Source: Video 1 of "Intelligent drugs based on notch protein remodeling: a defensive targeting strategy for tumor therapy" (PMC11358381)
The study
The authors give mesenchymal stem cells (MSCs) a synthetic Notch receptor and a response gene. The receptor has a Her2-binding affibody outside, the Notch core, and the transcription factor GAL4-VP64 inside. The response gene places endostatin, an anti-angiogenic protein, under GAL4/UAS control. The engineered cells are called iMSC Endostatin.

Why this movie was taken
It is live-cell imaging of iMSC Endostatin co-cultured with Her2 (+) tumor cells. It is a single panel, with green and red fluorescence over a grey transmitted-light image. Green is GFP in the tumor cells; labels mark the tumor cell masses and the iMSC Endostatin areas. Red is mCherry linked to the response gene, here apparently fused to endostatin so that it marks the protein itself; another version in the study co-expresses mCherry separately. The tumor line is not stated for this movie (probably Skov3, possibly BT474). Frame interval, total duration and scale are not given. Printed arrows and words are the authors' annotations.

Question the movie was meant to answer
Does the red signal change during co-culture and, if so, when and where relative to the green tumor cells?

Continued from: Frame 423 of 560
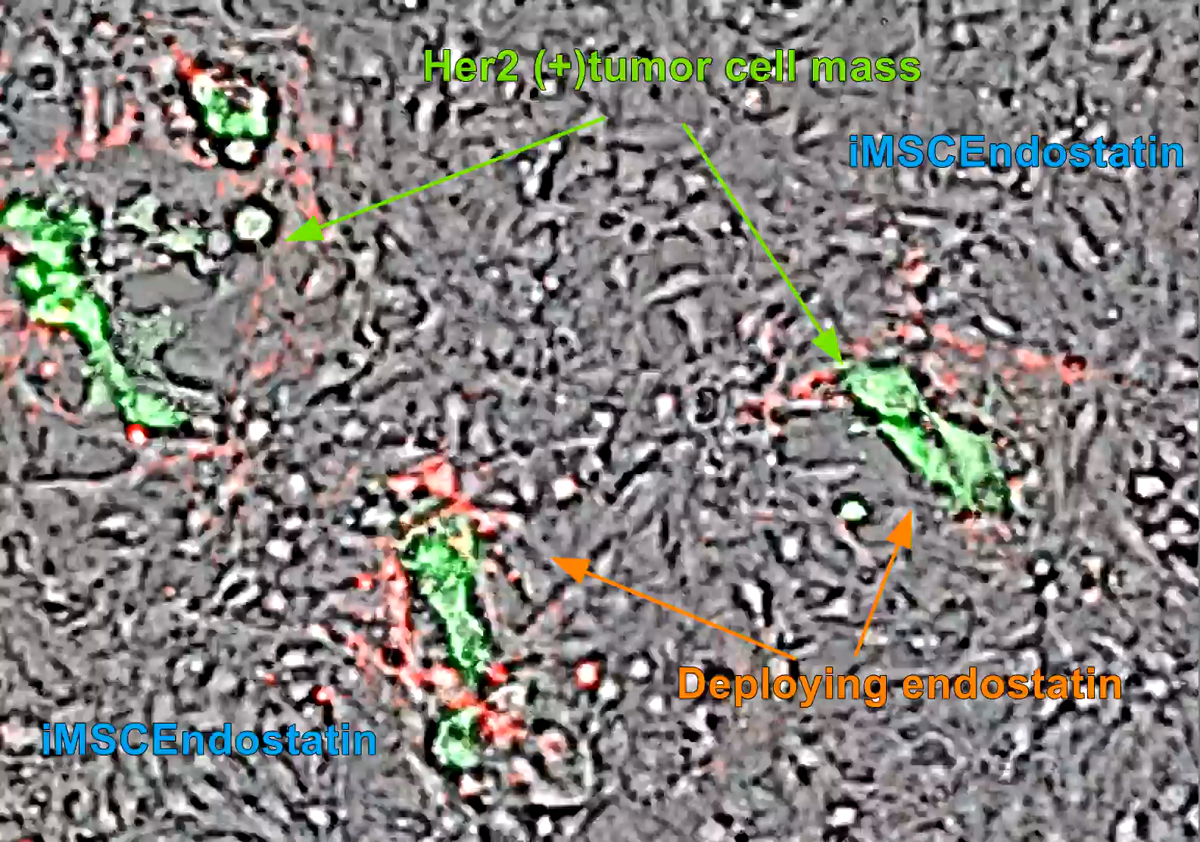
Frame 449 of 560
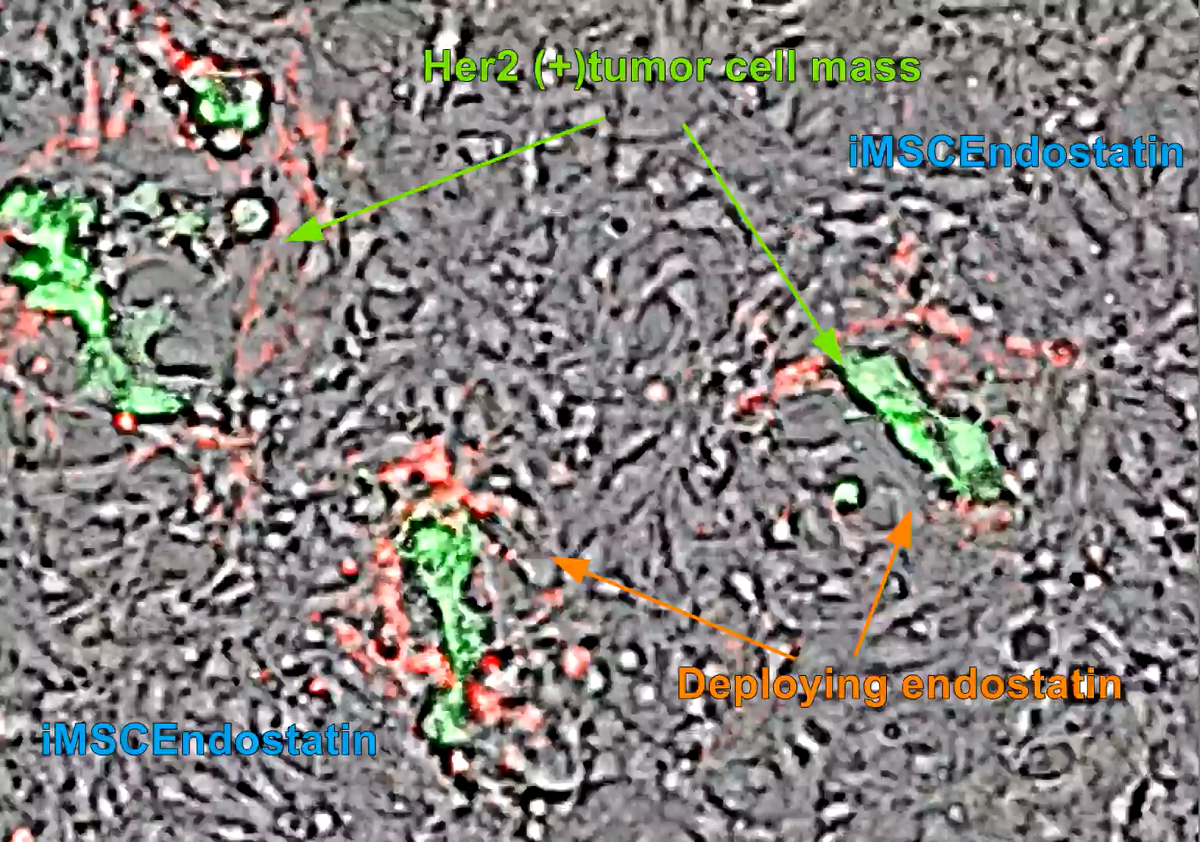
The stem cells' response keeps rising at the upper cluster, left-hand band and right-hand island, each by about a fifth to a third, while the lowest island has levelled. Images at the two ends are equally smooth, so this fits continued accumulation of fusion protein in living, spread cells. mCherry traces longer branches between the upper cluster and the round cell and beneath the band's tip. Beside the upper cluster, a round mCherry-positive cell is present at a single time point; spread mCherry-positive processes occupy the same place before and after, so brief rounding, as in mitosis, or a passing detached cell could explain it.

The left-hand island keeps contracting locally. The granular, weakly GFP-positive patch draws further against the band, enlarging the opening while the chain above still holds, so tension probably acts through unevenly strong junctions. The lowest island does the opposite: its lower lobe, previously set apart by a gap containing mCherry-positive material, is joined to the main body again by a thin GFP-positive neck, with mCherry-positive bodies close on both sides. mCherry at its upper end now sits mostly outside the GFP-positive cells, favouring an overlying stem cell over lasting uptake. The main masses retain GFP, so widespread killing is still not evident.

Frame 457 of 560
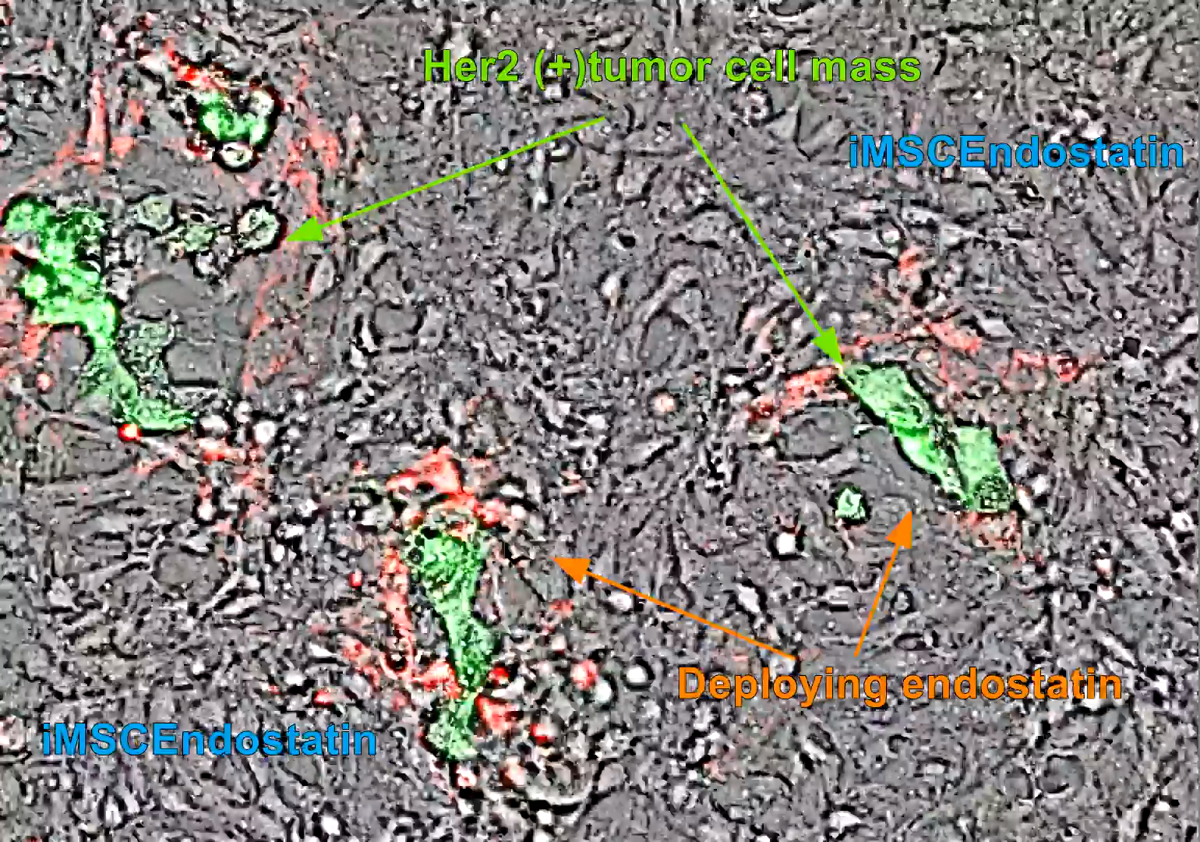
The co-culture is holding steady: neither the tumor islands nor the stem cells' response changes clearly in this short interval. The islands and the stem-cell layer move together, which is a shift of the field rather than migration. mCherry stays in the same bordering processes, and the compact focus beneath the left-hand band's tip persists. It sits on a small, rounded body, so a rounded responding cell or a fragment of one now seems likelier than vesicles within a spread process.

An abrupt sharpening shows the left-hand chain as separate, rounded, weakly GFP-positive cells, and the patch beside the gap as coarsely granular. Vacuolation or stress could explain this, but loss of adhesion without death also fits. The lowest island's new neck holds, and the lower lobe stays continuous with the main body, so the rejoining was not a passing overlap. The right-hand lobes still show a boundary between them. The main masses retain GFP, without clear killing.

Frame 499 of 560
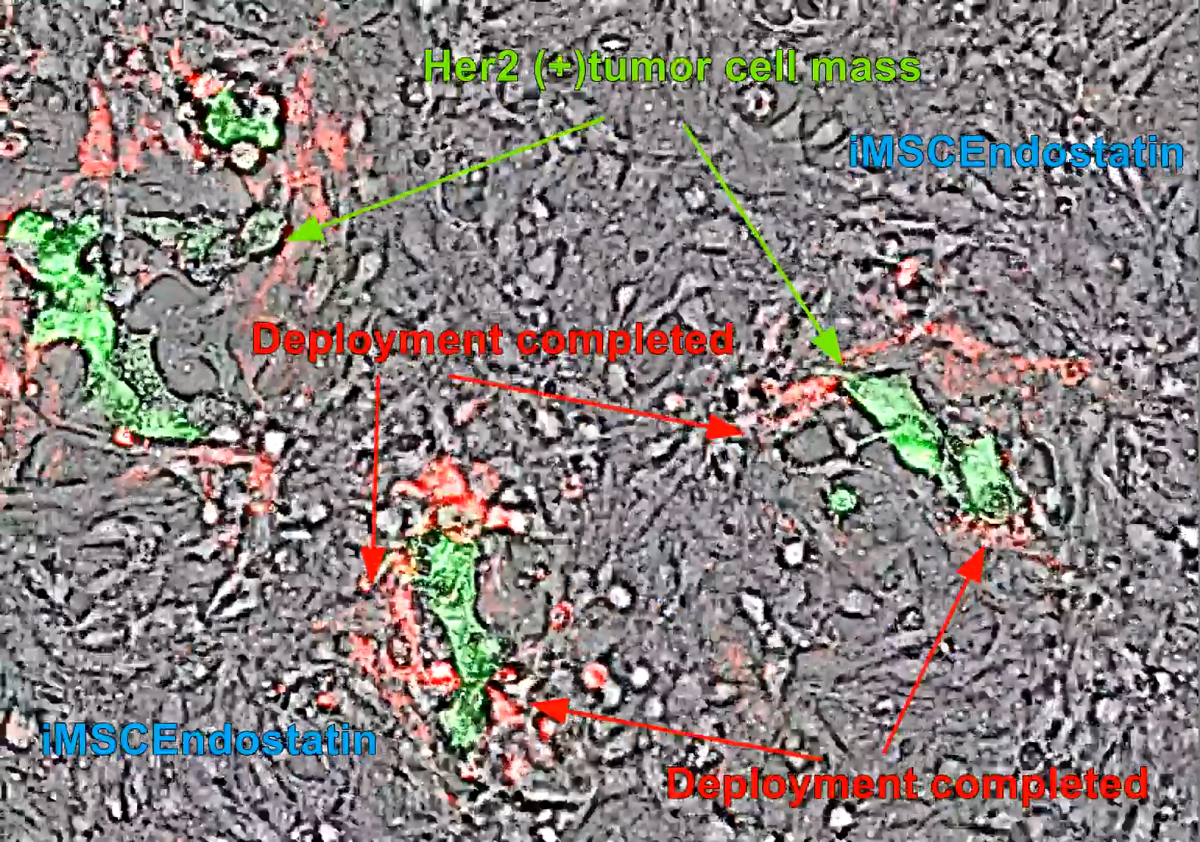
The stem cells' response is still climbing as the authors' label changes to "deployment completed". mCherry rises by about a third around the upper cluster, a fifth beside the right-hand island and a little more than a tenth at the other two islands. One stem cell between the upper cluster and the left-hand band shows it best: its thin mCherry streak fills out into a spread, roughly triangular, mCherry-positive cell body. That supports synthesis inside a living responder, although spreading and overlap could add to its area. The strongest signal stays against the lowest island's upper end and flank, and cells farther away remain mostly negative, as contact-gated expression predicts. Nothing in mCherry shows that delivery is finished. Beneath the left-hand band's tip the compact focus persists while a bordering process looks more continuous.

The clearest tumor change is in the left-hand chain. Its rounded, weakly GFP-positive cells lengthen and reconnect, and the round end cell becomes flatter and less refractile. This reversible loss of spreading weakens my stress reading. The gap below widens further as its granular patch hugs the band, consistent with continued tension. The main masses retain GFP, so the labelled deployment has not brought visible tumor clearance.

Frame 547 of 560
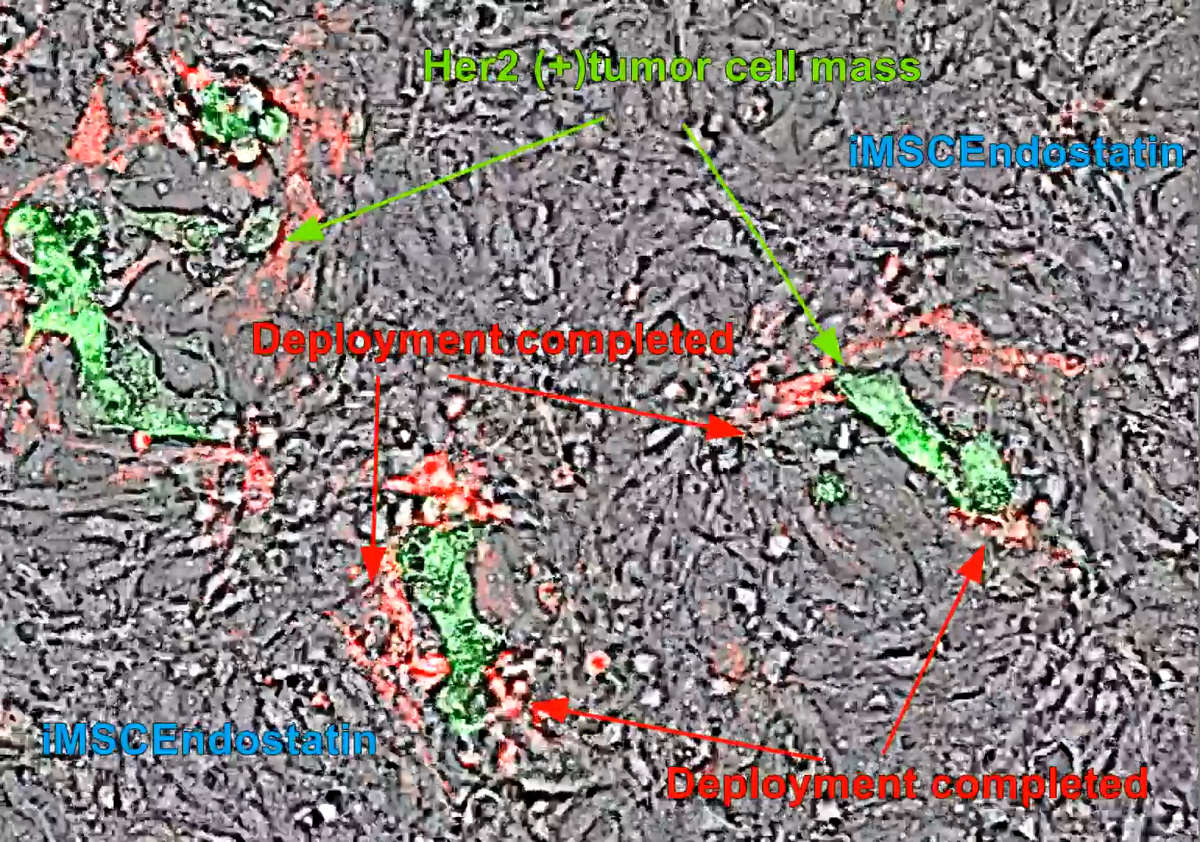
The left-hand island's granular, weakly GFP-positive patch is spreading again. It had hugged the bright band, but over the first half of the interval its edge advances into the opening, which narrows, and by the end the patch is flatter with a less sharp margin. The retraction I linked to tension was therefore at least partly reversible; renewed adhesion and protrusion probably now outweigh contraction. A faintly mCherry-positive process also becomes clearer between the band and the chain, so a responding stem cell may be reaching into this space. The chain still holds.

The upper cluster elongates, and a rounded GFP-positive cell stands out at its edge by the end, perhaps loosening or preparing to divide. The small detached cell beneath the right-hand island looks smaller and more ragged, possibly from declining health, though its outline varies with image sharpness.

The stem cells' response now climbs more slowly: mCherry rises somewhat around the upper cluster and left-hand band and hardly at the lowest island, while the filled stem cell beside the upper cluster keeps its signal. Synthesis may be approaching balance with secretion and turnover, or display saturation may hide further gain. The main tumor masses retain GFP. The movie thus supports a local, sustained response, but not tumor killing.

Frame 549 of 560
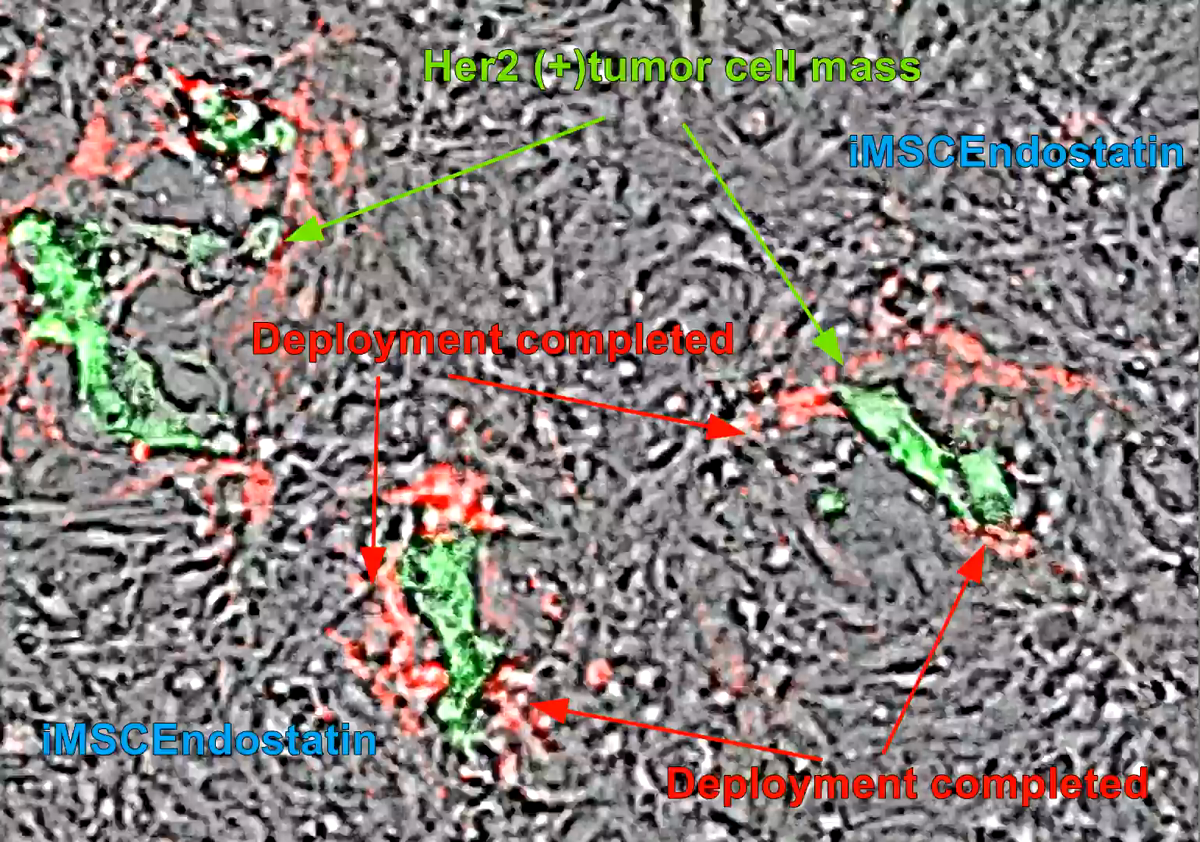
The co-culture holds steady over this single time-lapse step: neither the tumor islands nor the stem cells' response takes a clear biological step. An abrupt change in image sharpness accounts for most apparent differences, including the smaller-looking end cell of the left-hand chain and the less distinct rounded cell at the upper cluster's edge, so I would not infer contraction, division or respreading there.

The granular, weakly GFP-positive patch stays spread beside the left-hand band. A thin, curved margin with faint GFP continues from it around the far side of the opening, probably the edge of a very flat tumor cell. That weakens my "apparently cell-free" reading of this space: a thin lamella may cover part of it.

mCherry persists in the process between band and chain and along every other tumor border, which fits sustained contact-driven expression or slowly cleared protein. The main masses retain GFP, without clear killing.

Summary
IMSC Endostatin cells sense Her2 by touch. Affibody binding and pulling should trigger Notch cleavage, by ADAM then γ-secretase in other synthetic Notch receptors (PMC7069970), freeing GAL4-VP64 to switch on the mCherry-linked endostatin gene. Those molecular steps are inferred; the movie shows only the output. Only frame numbers are available as times, and the 560 frames hold 67 distinct images, each repeated for about eight frames.

At frame 1, GFP-positive tumor islands lie among largely mCherry-negative stem cells. Flecks remain inconclusive through frame 73. Persistent mCherry then appears almost together beside the right-hand island, upper cluster and lowest island by frames 105–130; the left-hand band's border stays sparse. After little net change from about frame 150 to 240, the signal climbs first around the lowest island (frames 241–307), then around the other islands (from about frame 340). It slows after about frame 500.

Meanwhile the ring-shaped island opens and splits, and islands round, respread and rejoin in places. Total GFP-positive area stays within roughly 10–15% throughout, so clear tumor killing is not seen.

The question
The movie answers this clearly for change and location, but only partly for timing. mCherry rises from near background (frames 1–73), becomes persistent at tumor borders (frames 105–155), and keeps accumulating to about frame 500. By the end roughly a fifth to a quarter of the area just outside the GFP-positive islands is mCherry-positive, against about 0.3% far from them. Comparing images of similar sharpness gives the same rise, so blur does not explain it. This supports contact-gated expression. Onset cannot be given in hours. Without Her2-negative tumor cells or a receptor-less control, Her2 dependence is unproven; other synthetic Notch receptors can fire without ligand (PMC7069970), although the closeness to tumor argues against leak alone. Secretion and the authors' "deployment completed" are not demonstrated, and mCherry is still rising when that label appears.

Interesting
First, islands start responding at similar times but strengthen at different ones. The lowest island's border is strongly mCherry-positive by about frame 300, whereas the upper cluster and left-hand band catch up only between about frames 340 and 500. Her2 access, receptor level, pulling force or the number of touching stem cells may differ. I am fairly confident of the sequence but not its cause. Staining Her2 and receptor, and tracking single-cell onset, would test this.

Second, mCherry-positive processes extend away from tumor surfaces, notably outside the right-hand island (frames 423 and 549), and one stem cell beside the upper cluster visibly fills with mCherry (frames 457–499). Responders may keep stable protein after leaving, send long processes to Her2, or release fusion protein that binds matrix. The filling cell favours protein held inside cells. A membrane label, surface staining without permeabilization and secretion blockade would separate these.

Third, tumor remodeling begins by frame 41, before convincing mCherry, and the marked rounding near frames 140–240 affects stem cells across the whole field too, then reverses. Tumor contractility, stem-cell squeezing or a shared culture or focus change therefore seems likelier than endostatin as the cause. I am confident of the order, moderately so of the interpretation. Tumor-only cultures, unengineered MSCs and cell-specific myosin inhibition could test it.

